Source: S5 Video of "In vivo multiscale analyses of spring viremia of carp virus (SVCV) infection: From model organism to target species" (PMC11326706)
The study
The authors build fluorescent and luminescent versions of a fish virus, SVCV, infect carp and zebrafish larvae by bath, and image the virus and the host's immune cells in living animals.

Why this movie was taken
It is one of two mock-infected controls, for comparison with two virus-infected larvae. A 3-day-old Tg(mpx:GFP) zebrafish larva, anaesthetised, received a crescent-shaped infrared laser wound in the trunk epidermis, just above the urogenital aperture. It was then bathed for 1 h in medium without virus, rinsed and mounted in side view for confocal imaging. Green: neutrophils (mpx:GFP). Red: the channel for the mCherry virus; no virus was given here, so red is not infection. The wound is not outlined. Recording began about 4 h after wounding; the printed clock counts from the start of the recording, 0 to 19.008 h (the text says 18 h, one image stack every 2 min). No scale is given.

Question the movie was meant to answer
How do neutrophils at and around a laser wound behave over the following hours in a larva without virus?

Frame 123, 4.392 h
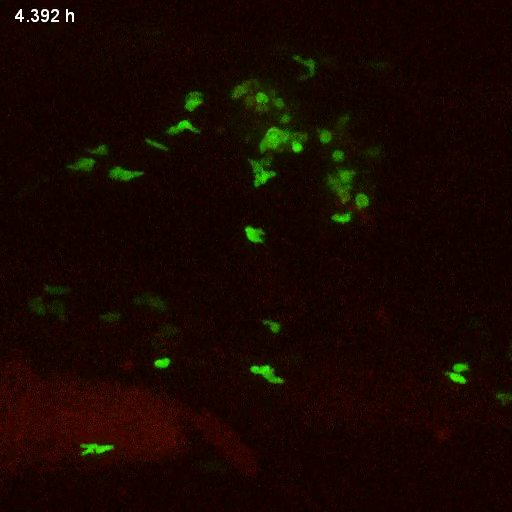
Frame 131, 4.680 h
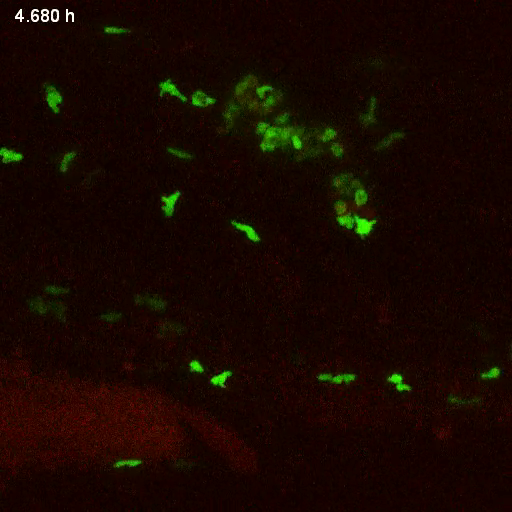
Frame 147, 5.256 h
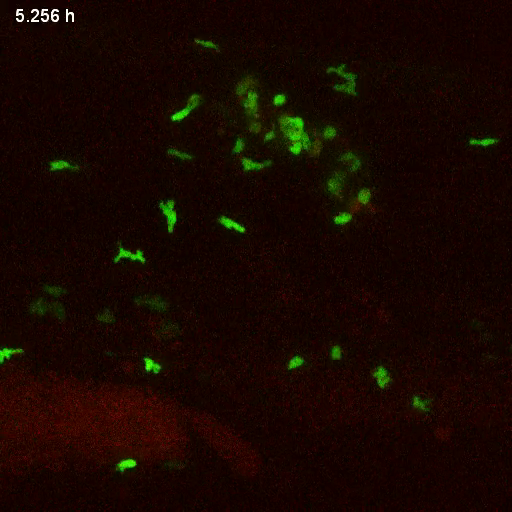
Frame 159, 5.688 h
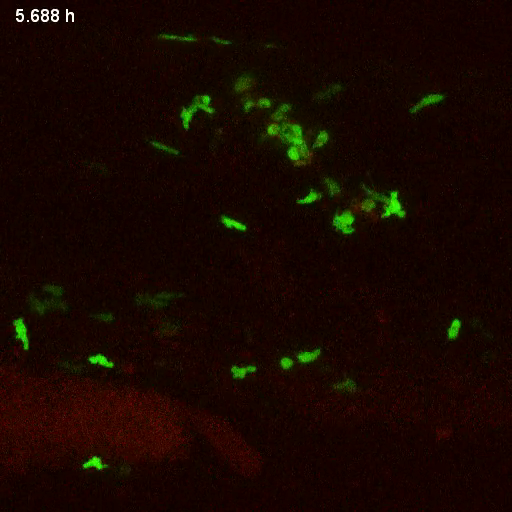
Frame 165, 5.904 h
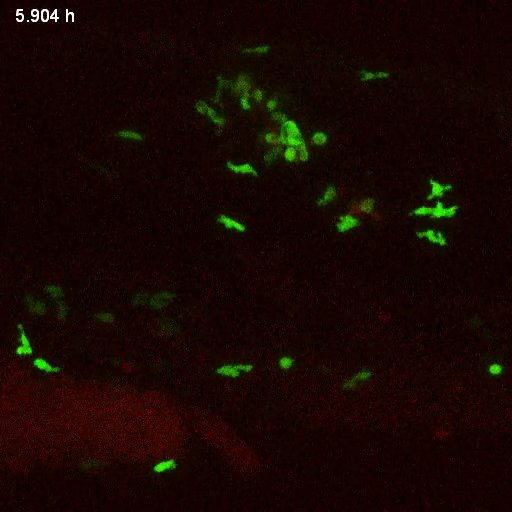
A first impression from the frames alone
A rounded neutrophil seems to turn from GFP-bright to mCherry-channel-dominated while moving slowly headward: possible engulfed, digested neutrophil. Seen: at 4.32-4.39 h (frames 121, 123) two rounded GFP-positive cells lie one above the other at the knot's tailward edge. At 4.68-5.40 h (frames 131, 136, 147, 151) the ventral one looks dimmer and yellow-orange, while its neighbour stays bright. At 5.69-6.05 h an mCherry-channel-dominated body lies progressively farther headward, and by about 6.5 h it lies under the knot's remnant. The total shift is roughly three to four cell diameters, while the bright rounded neighbour barely moves. Known: GFP dims in acidic phagosomes, and macrophages remove dying neutrophils. Inference: a dying neutrophil may be digested and carried by an unlabelled phagocyte, leaving autofluorescent remains. This contradicts my notes, which said no fading bodies were seen and credited loss mainly to dispersal. Identity is inferred across sampled frames in a crowded region.

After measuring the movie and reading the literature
Neutrophil does not redden; separate red body arrives
In a wounded, virus-free zebrafish larva, the immune cell that seemed to turn from green to orange is better explained by a separate faint red body that drifted in beside it, although one other neutrophil at the same wound does slowly lose its green next to another such red body.

First, what cannot be tested: the movie is a projection with no z-planes, no macrophage label and no death marker. Whether anything here was eaten is inference.

Neutrophils that die at a wound are expected to be engulfed, and green fluorescent protein should fade during digestion. The first reader thought one round neutrophil did this, turning slowly from green to red-dominated while being carried headward.

The objects are there. Two round green cells stand at the cluster's tailward edge; later a dim orange body lies at the place of the ventral one and moves headward. The slow change is not there. The cell's red-to-green ratio stays at 0.12-0.28 through frame 146, like its neighbour's; then green at that spot drops from 132 to 50 in one 2-minute step with red unchanged.

A separate faint red body, with almost no green, is already 13-18 pixels away at frames 122-128. Its raw red is 9-14, where 99% of comparable tissue reads below 6. It drifts headward, lies beside the green cell from about frame 130, and continues as the 'converted' body. The colour change is therefore best read as one object replacing another in the projection. Against this, the red body is faint and spread out during contact, and its peak red doubles afterwards, so some contribution from the green cell is not excluded. By 6.5 h a second red patch has joined.

The green cell's fate is open. It had stepped 9 pixels towards the cluster, whose nearest lobe brightened; summed green is conserved from frame 145 to 147 but 13% below frame 146. Yet the red body has more green after contact (about 50, against 10-17), beyond the halo elsewhere (10-22), and this falls below 30 within an hour.

Of three round green cells followed beside red bodies here, one fades gradually, one is lost in a step and one does not fade. The gradual case, at the tailward cluster, falls from about 120 to 30 over frames 145-199, with total red 27-36; but its corrected red rises, so overlap contributes. In infected larva S7, one isolated motile body falls from 102 to 14 with steady red, where viral mCherry is possible. A stationary neutrophil shows no bleaching.

The paper reports only mean green in a fixed region. Efferocytosis of neutrophils is known; the nearest paper opened found very little at larval zebrafish injuries.

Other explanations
1. One dying neutrophil slowly digested, green to red (first reader): against, ratio flat to f146 and the separate body; about 5% as worded.
2. Rapid uptake of B by the red body with fast GFP loss: for, acquired green, step-like loss, rise of red peak; against, lobe+B green conserved f145 to f147 although down 13% from f146. Within the open 45%.
3. Sudden lysis or NET-like loss of B: could give the step; no fragments seen, not specifically searched for. Small part of the 45%.
4. Depth or focus: A and the bright knot cell do not dim at f147. Under 5%.
5. Bleaching: stationary neutrophil 223 to 215 over frames 195-515. Excluded.
6. Compression: frame 116 is blurred and image difference jumps at 145-147; single-frame values there are unsafe, the lasting change from 147 is not explained.
7. Halo from the knot: other edges 10-22 against 46-59 in the body; out-of-plane GFP not excluded.
8. Fixed debris uncovered: against, the body moves about 70 px from f122 to f184.
9. For the tailward fade, the red body sliding over a dimming or departing neutrophil: its red excess rises from 4-6 to 25, so this stays open.

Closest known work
Nearest opened: PMC7604347: larval zebrafish injuries with mpx:GFP and mpeg1:mCherry; resolution by reverse migration with very little neutrophil apoptosis or efferocytosis; it cites Ellett 2011 and Meszaros 1999 for efferocytosis of neutrophils in other injury models. Same cells and question, with labelled macrophages; differs in wound. Left as new: only one unlabelled, single-cell fade timed at a laser wound in a mock larva (plus one in an infected larva).
PMC8298094 (opened): swarming at zebrafish wounds, cytoplasmic balloons that become PI-positive and lose green, and neutrophil apoptosis near 4 h by caspase reporter; no red residue or transport in the passages read.
PMC5105078 (opened): increased neutrophil apoptosis 8-12 hpi after CDK9 manipulation in tail wounds; no single-cell fade in the passages read.
PMC7612538 (abstract only): CharON reporter tracks apoptosis and efferocytosis in Drosophila.
PMC1716176 (abstract opening only): hypothesis that neutrophils engulf apoptotic cells in inflamed lung.

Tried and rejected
Gradual change in B: rejected by frame-by-frame ratios. Deciding B's fate by summed green: inconclusive, the knot fluctuates as much. Reading the tailward fade as a constant red residue uncovered: not upheld, since bleed-corrected red rises from 4-6 to 25. Automatic track in S7: frames 186-198 discarded. S4 red survey: fixed red too strong to search.

